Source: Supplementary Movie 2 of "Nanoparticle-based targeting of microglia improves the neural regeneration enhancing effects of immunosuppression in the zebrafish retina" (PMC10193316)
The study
The authors kill rod photoreceptors in living zebrafish larvae by giving the prodrug metronidazole to fish whose rods express nitroreductase, then test how the glucocorticoid dexamethasone, free or attached to dendrimer nanoparticles, affects microglia and retinal regeneration.

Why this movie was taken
It is one of four conditions compared (untreated, dexamethasone only, ablated, ablated plus dexamethasone). This is dexamethasone only: no metronidazole, so rods were not ablated; 2.5 µM dexamethasone in the water. Live, anaesthetised larva, about 6 days old, imaged about 12 h into dexamethasone by adaptive optics lattice light-sheet microscopy. Yellow: rods, Tg(rho:YFP-NTR). Cyan (false colour for membrane tdTomato): microglia/macrophages, Tg(mfap4.1:Tomato-CAAX). Single panel; the inner nuclear layer is to the right of the rods. Volumes in this series were taken every 30 to 180 s; the exact interval for this file is not given, and no clock or scale bar is visible in the frames seen.

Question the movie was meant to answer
What shape are the labelled microglia/macrophages, and how do they move relative to the rods, when dexamethasone is given without rod ablation?

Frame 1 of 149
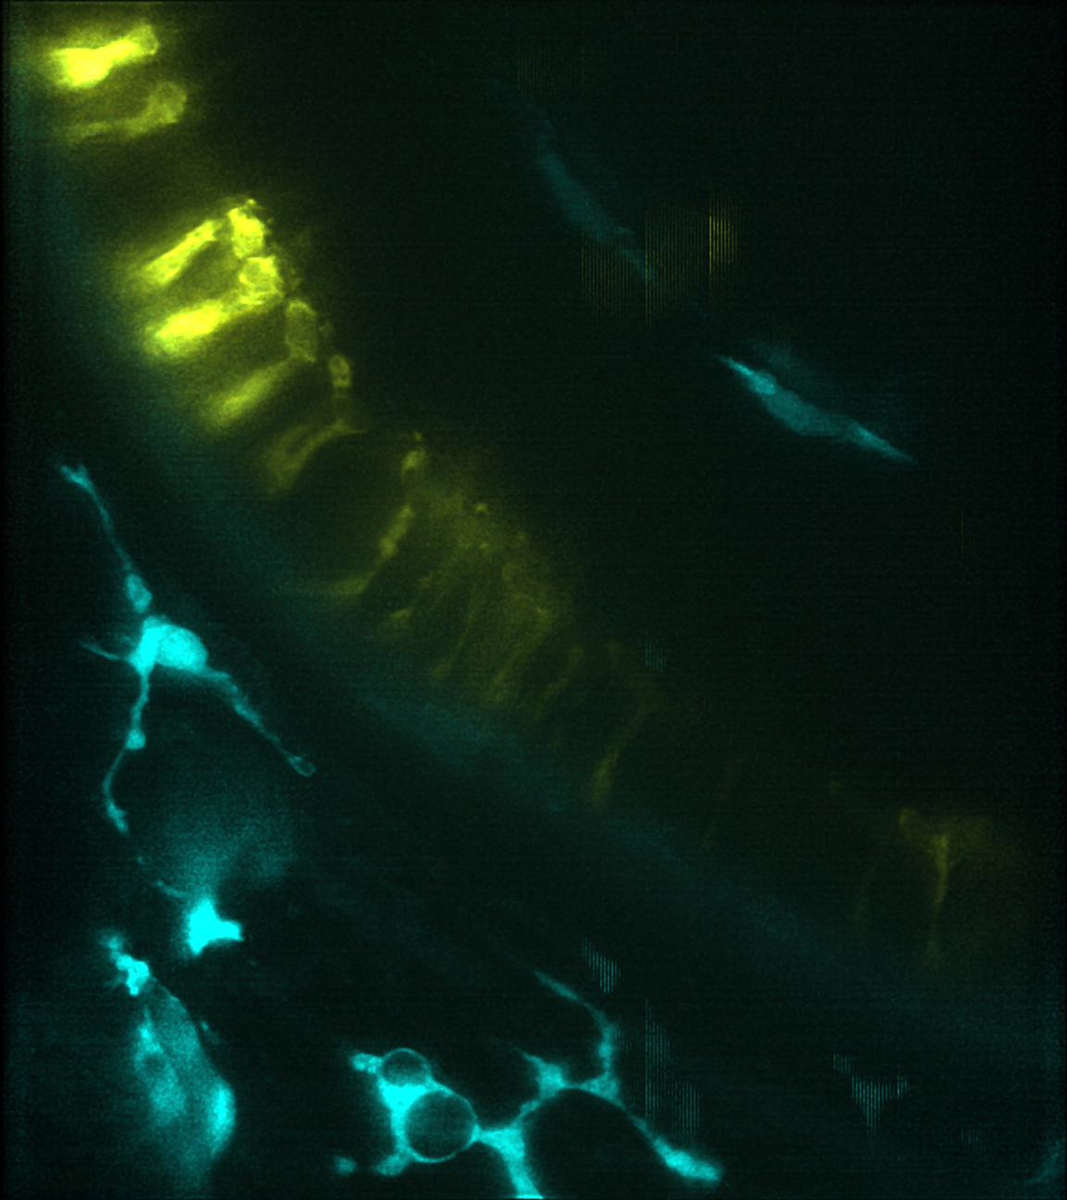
This is the outer retina of a living larva with its resident and neighbouring phagocytes. Rods capture light in outer segments that face the pigment epithelium and relay signals inward. Microglia normally survey the neural retina with mobile processes and clear dying cells. Dexamethasone acts through the glucocorticoid receptor, which in other systems dampens inflammatory gene expression; without ablation, the movie asks what the drug does to phagocyte shape and movement when no wave of rod death is calling them in.

The YFP-labelled rods still stand as elongated cells across their layer, with rounded, probably somal, profiles on the inner side, so there is no sign of wholesale loss. Their uneven brightness could reflect variable expression or imaging depth.

On the inner nuclear layer side, two mfap4-positive cells are slender spindles, probably microglia, and neither touches the rods in this view. On the opposite side, beyond the outer segments, lie branched cells. By position these are probably macrophages outside the neural retina, in choroidal or periocular tissue. One extends long, beaded processes; another carries two large membrane-bounded spheres, which could be phagosomes, macropinosomes or wrapped neighbours. Whether any of these cells is migrating cannot be judged from one frame.

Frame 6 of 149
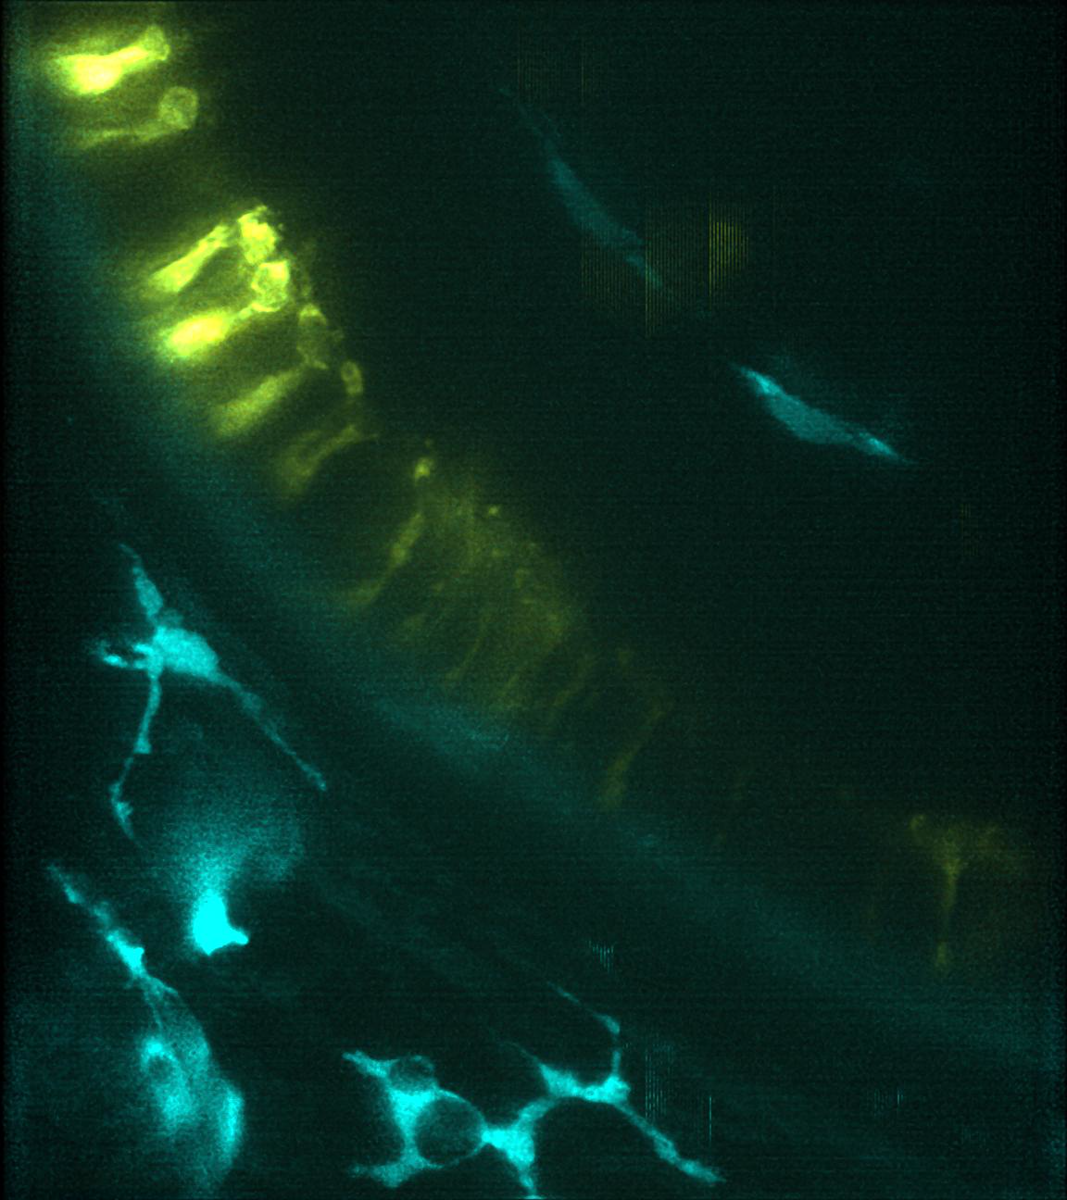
The phagocytes outside the retina are remodelling their processes while their cell bodies stay put, which is probing in place rather than migration. In the branched cell nearest the rods, the long process running along the eye's outer edge shortens step by step to roughly half its length. The beaded extension toward its bright neighbour also withdraws, while the short arms on its far side thicken. Below it, another cell pushes out a thin process, draws it back and extends it again. This turnover probably reflects local actin assembly and disassembly, so dexamethasone has not frozen these cells, though one condition cannot show whether it slows them.

The cell with two spheres keeps both, but the smaller one's rim flattens and an adjacent blunt protrusion sharpens. A shrinking vacuole, a changing wrap or a shift in focus could each explain this.

The inner spindles barely change relative to the rods, allowing for slight whole-tissue drift. The rods keep their form, and no phagocyte approaches them.

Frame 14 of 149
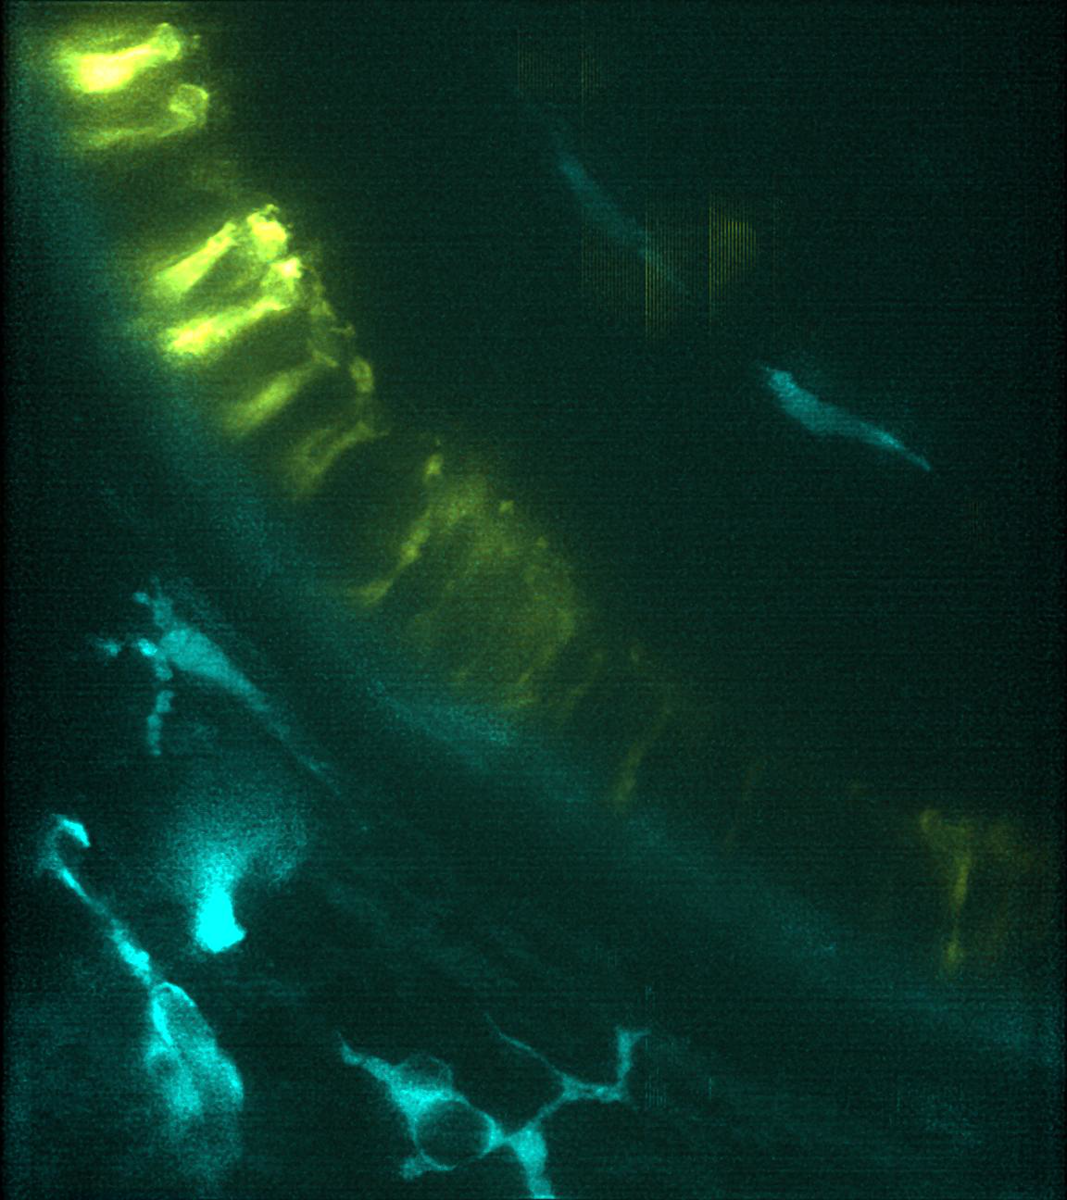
The phagocytes outside the retina are redistributing their reach, each lengthening some processes while giving up others as their cell bodies stay anchored. The cell with the long thin process extends it in an early burst, over the first few frames, then holds its length until the tip bends back into a bright hook at the end. Local actin growth probably drives the tip, which may be bending around an unlabelled obstacle or sampling a surface.

The branched cell nearest the rods mostly withdraws. Its beaded extension is lost from the far end inward, by over half its length. Of its two processes along the eye's edge, the one that had been shortening dwindles to a stub, while the opposite one keeps its reach, though its tip dims, perhaps by leaving the focal plane. The cell is thus becoming one-sided along that edge.

Beside the two-sphere cell, one long arm shortens step by step over the second half of the interval and is gone by frame 14, while another branch thickens at its tip and a new hair-thin process grows between them. Both spheres remain, which weakens the idea of a rapidly shrinking vacuole.

The inner spindles stay unbranched and shift mostly with the rods, so neither is clearly migrating.

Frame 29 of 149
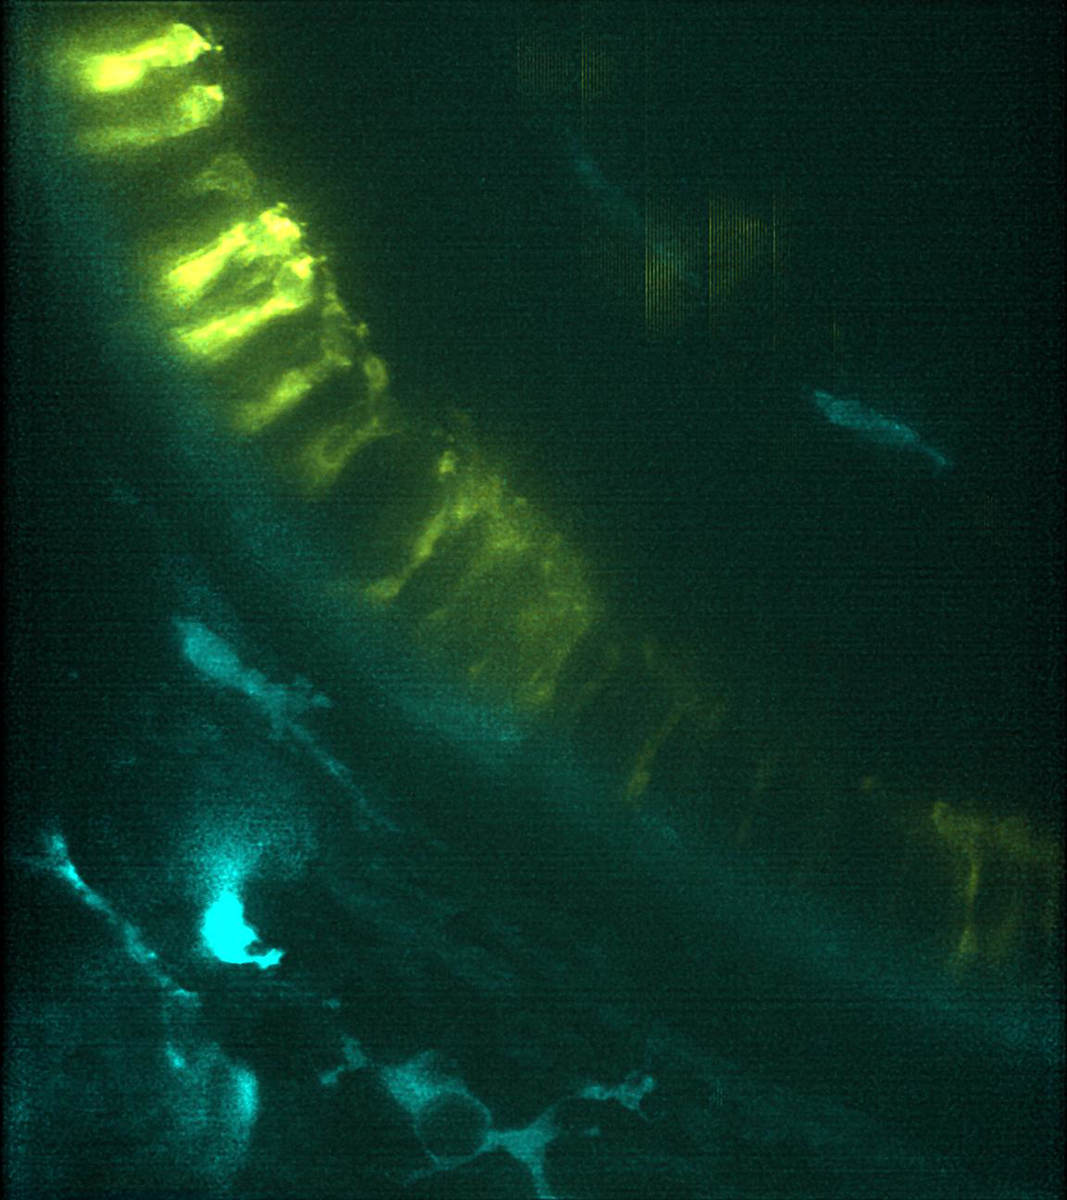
The phagocyte nearest the rods is reorganising its outline, first simplifying and then branching from a new site. It withdraws its outer arms, including the beaded one, until it is a smooth, elongated body. It keeps its long process along the eye's edge, then sprouts short arms partway along it. Its soma barely moves, so this is probably a shift in where actin-driven protrusion occurs, without migration.

Its bright, compact neighbour stays blunt for most of the interval, then quickly extends a hooked protrusion. The long-process cell unfolds its hook into a small, changing fork, while its shaft thins and its body fades. Beside the two-sphere cell, the branched arm retracts, then regrows with a ruffled tip. The large sphere persists, but the smaller is now indistinct, so shrinkage is possible again, as is loss of focus.

The clearer inner spindle draws in its rod-facing end, dims, and begins to shift inward farther than the rods drift, while its companion keeps pace with the rods. That is the first sign of a retinal microglia moving on its own. It could also be a tilted cell sliding through the focal plane, since both spindles fade and another rod comes into view. No phagocyte contacts the rods.

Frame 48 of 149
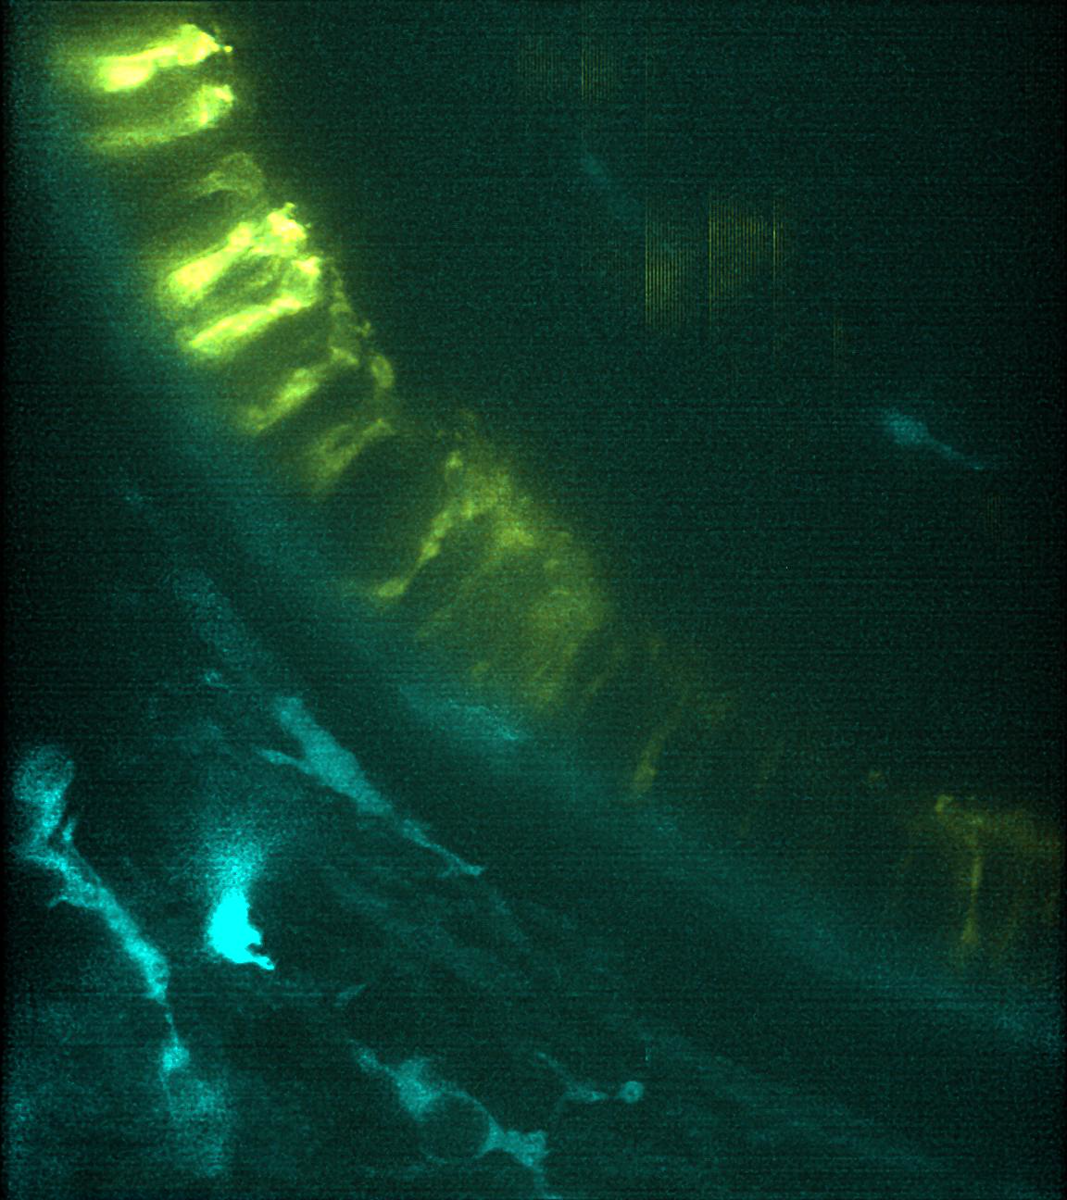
The phagocyte nearest the rods has switched from probing to migrating, running along the eye's outer edge parallel to the rod layer. Its long process advances first and its thick body then follows along the same line, while the old rear thins to a faint remnant. A side arm on the rod-facing side is lost and another appears on the opposite side. This looks like leading-edge protrusion followed by rear contraction, probably guided by tissue planes, and it shows that these cells are not permanently anchored under dexamethasone.

The long-process cell thickens its shaft as its base dims and narrows, so cell mass is probably moving into the process. Its tip branches, throws out thin curved arms, then broadens into a rounded ruffle, perhaps around unlabelled material.

The two-sphere cell keeps its large sphere, and one arm now ends in a bead. The clearer inner spindle draws in its rod-facing end while its far end gains slightly, suggesting slow movement away from the rods, though depth changes may contribute. The rods remain intact and uncontacted.

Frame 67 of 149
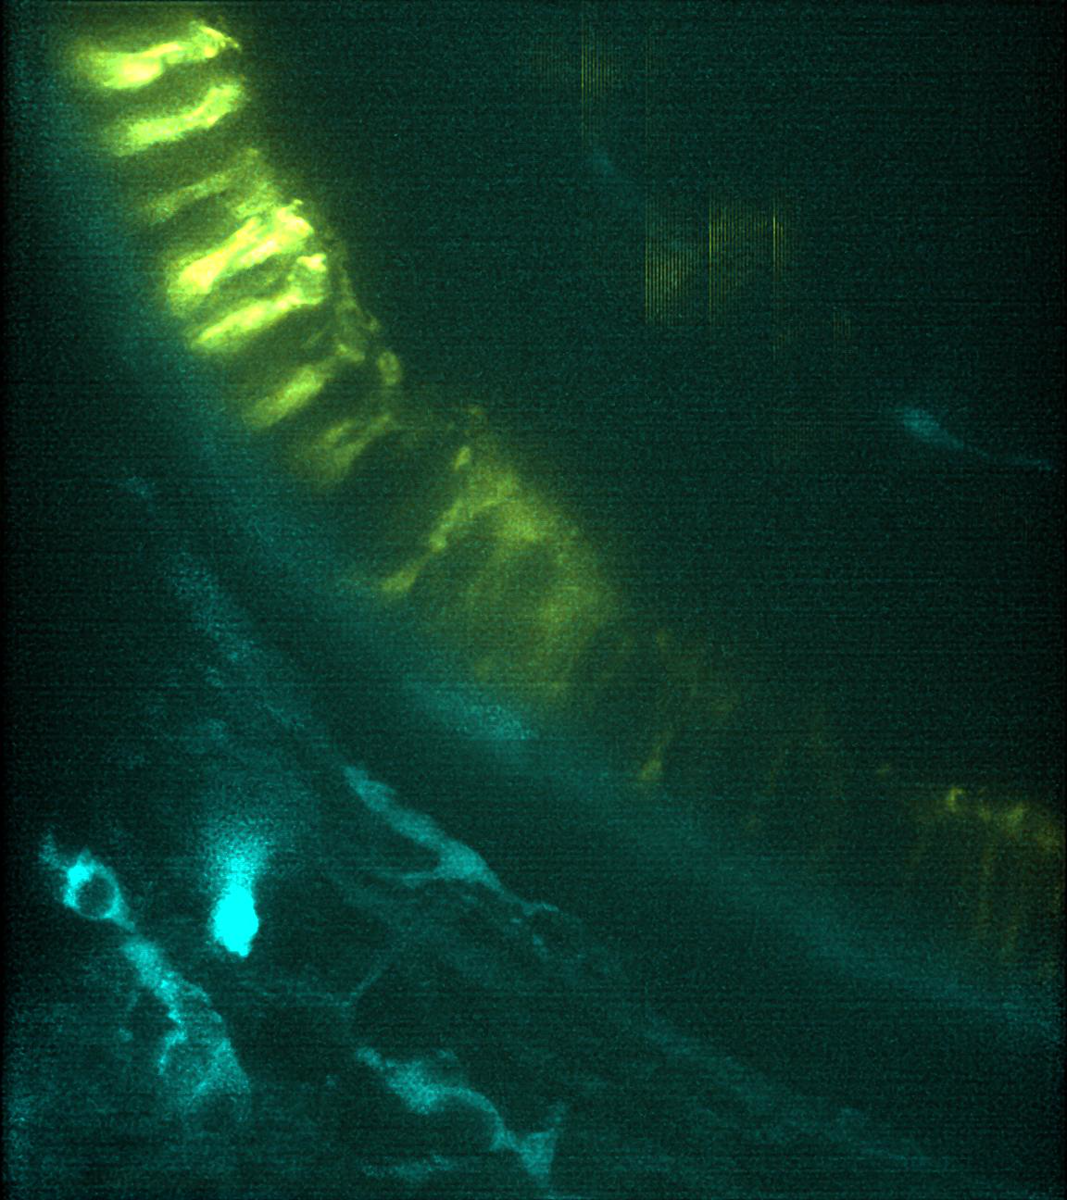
The long-process phagocyte is moving its bulk back and forth between its two ends, which corrects the earlier suggestion of a one-way transfer into the process. Its thick region slides toward the base, gathers at the tip while the shaft thins to a thread, then refills the shaft. Actomyosin contraction probably drives this flow, though part of the cell may be leaving focus. The ruffled tip meanwhile collapses toward the base and, within about two frames near frame 58, membrane surrounds an unlabelled space that rounds up into a bright ring. That fits a closing phagocytic or macropinocytic cup, but no cargo is visible. At the cell's base, membrane briefly outlines two adjoining rounded spaces and then one, so this cell wraps or holds unlabelled compartments at both ends.

The phagocyte nearest the rods keeps migrating along the eye's edge. It loses its rear side arm, then broadens and forks at the front, so protrusion remains polarised. Its compact neighbour extends and withdraws one thin process without travelling. The two-sphere cell loses its beaded arm, and its large sphere's rim is now incomplete, through opening or defocus.

The clearer inner spindle lengthens its process away from the rods, while its body shifts mostly with the tissue. The rods remain intact and uncontacted.

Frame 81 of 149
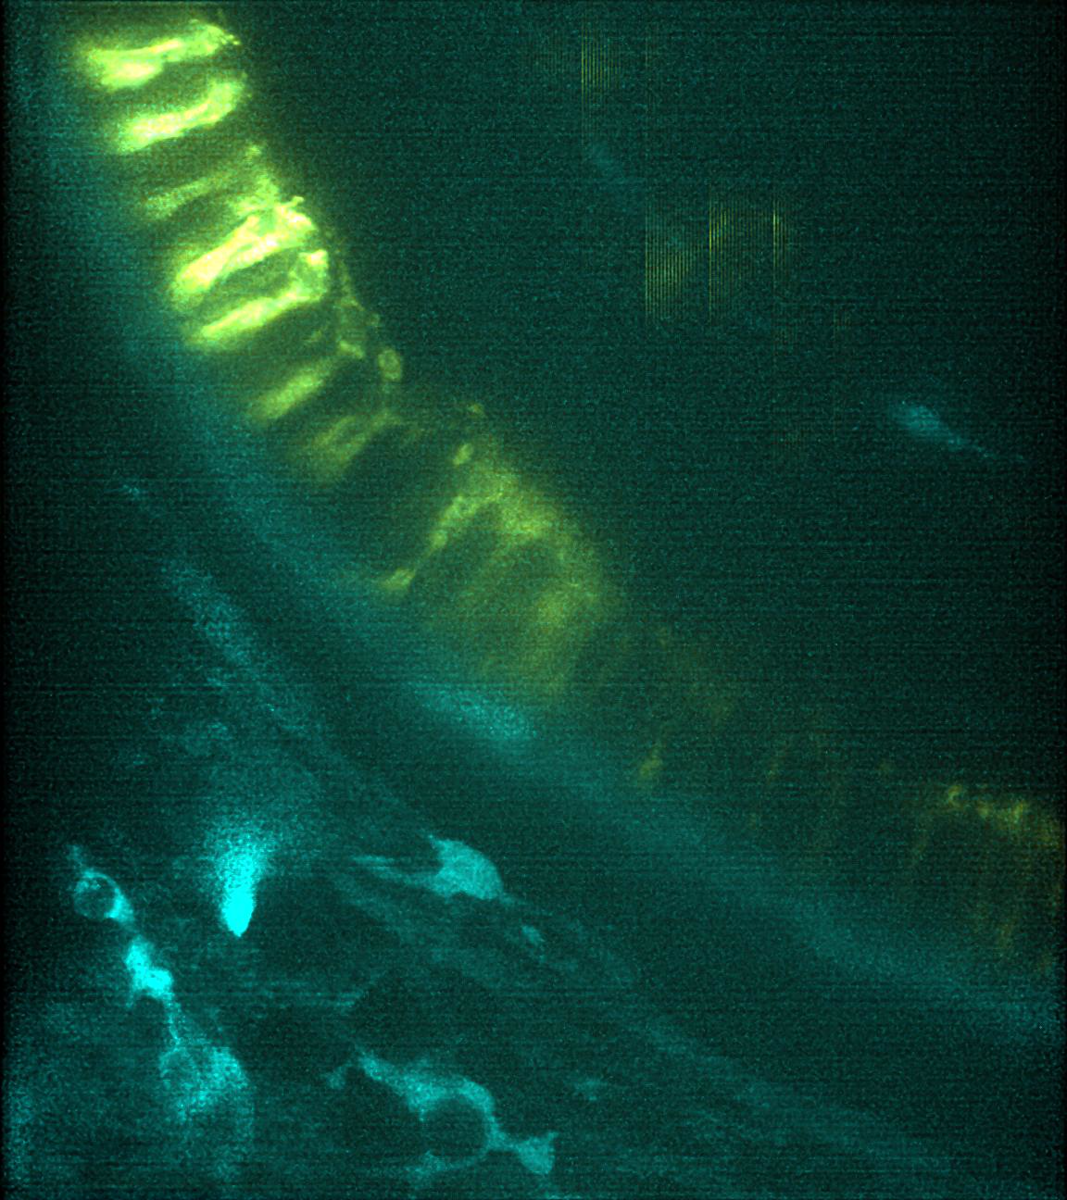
The long-process phagocyte is still moving its contents to and fro while holding the same round compartment at its tip. Its mass first collects at the base, leaving the shaft a thread, then climbs back as a bright knot partway along, with a thread now on the base side. Contraction waves probably drive this, though depth changes may contribute. The ring's rim thins and its outer ruffle shrinks, then partly regrows, but its diameter barely changes. That fits a sealed vacuole or a wrapped, unlabelled object better than a cup still closing.

The phagocyte along the eye's edge has paused: its long rear arm retracts into a body that rounds up but hardly advances, and its forked front shortens. A second trailing arm persists, so polarity is weakening.

The two-sphere cell's large rim is nearly complete again, making permanent opening unlikely. The inner spindle's process away from the rods shortens or dims, so its earlier extension was not sustained travel. The rods remain intact and uncontacted.

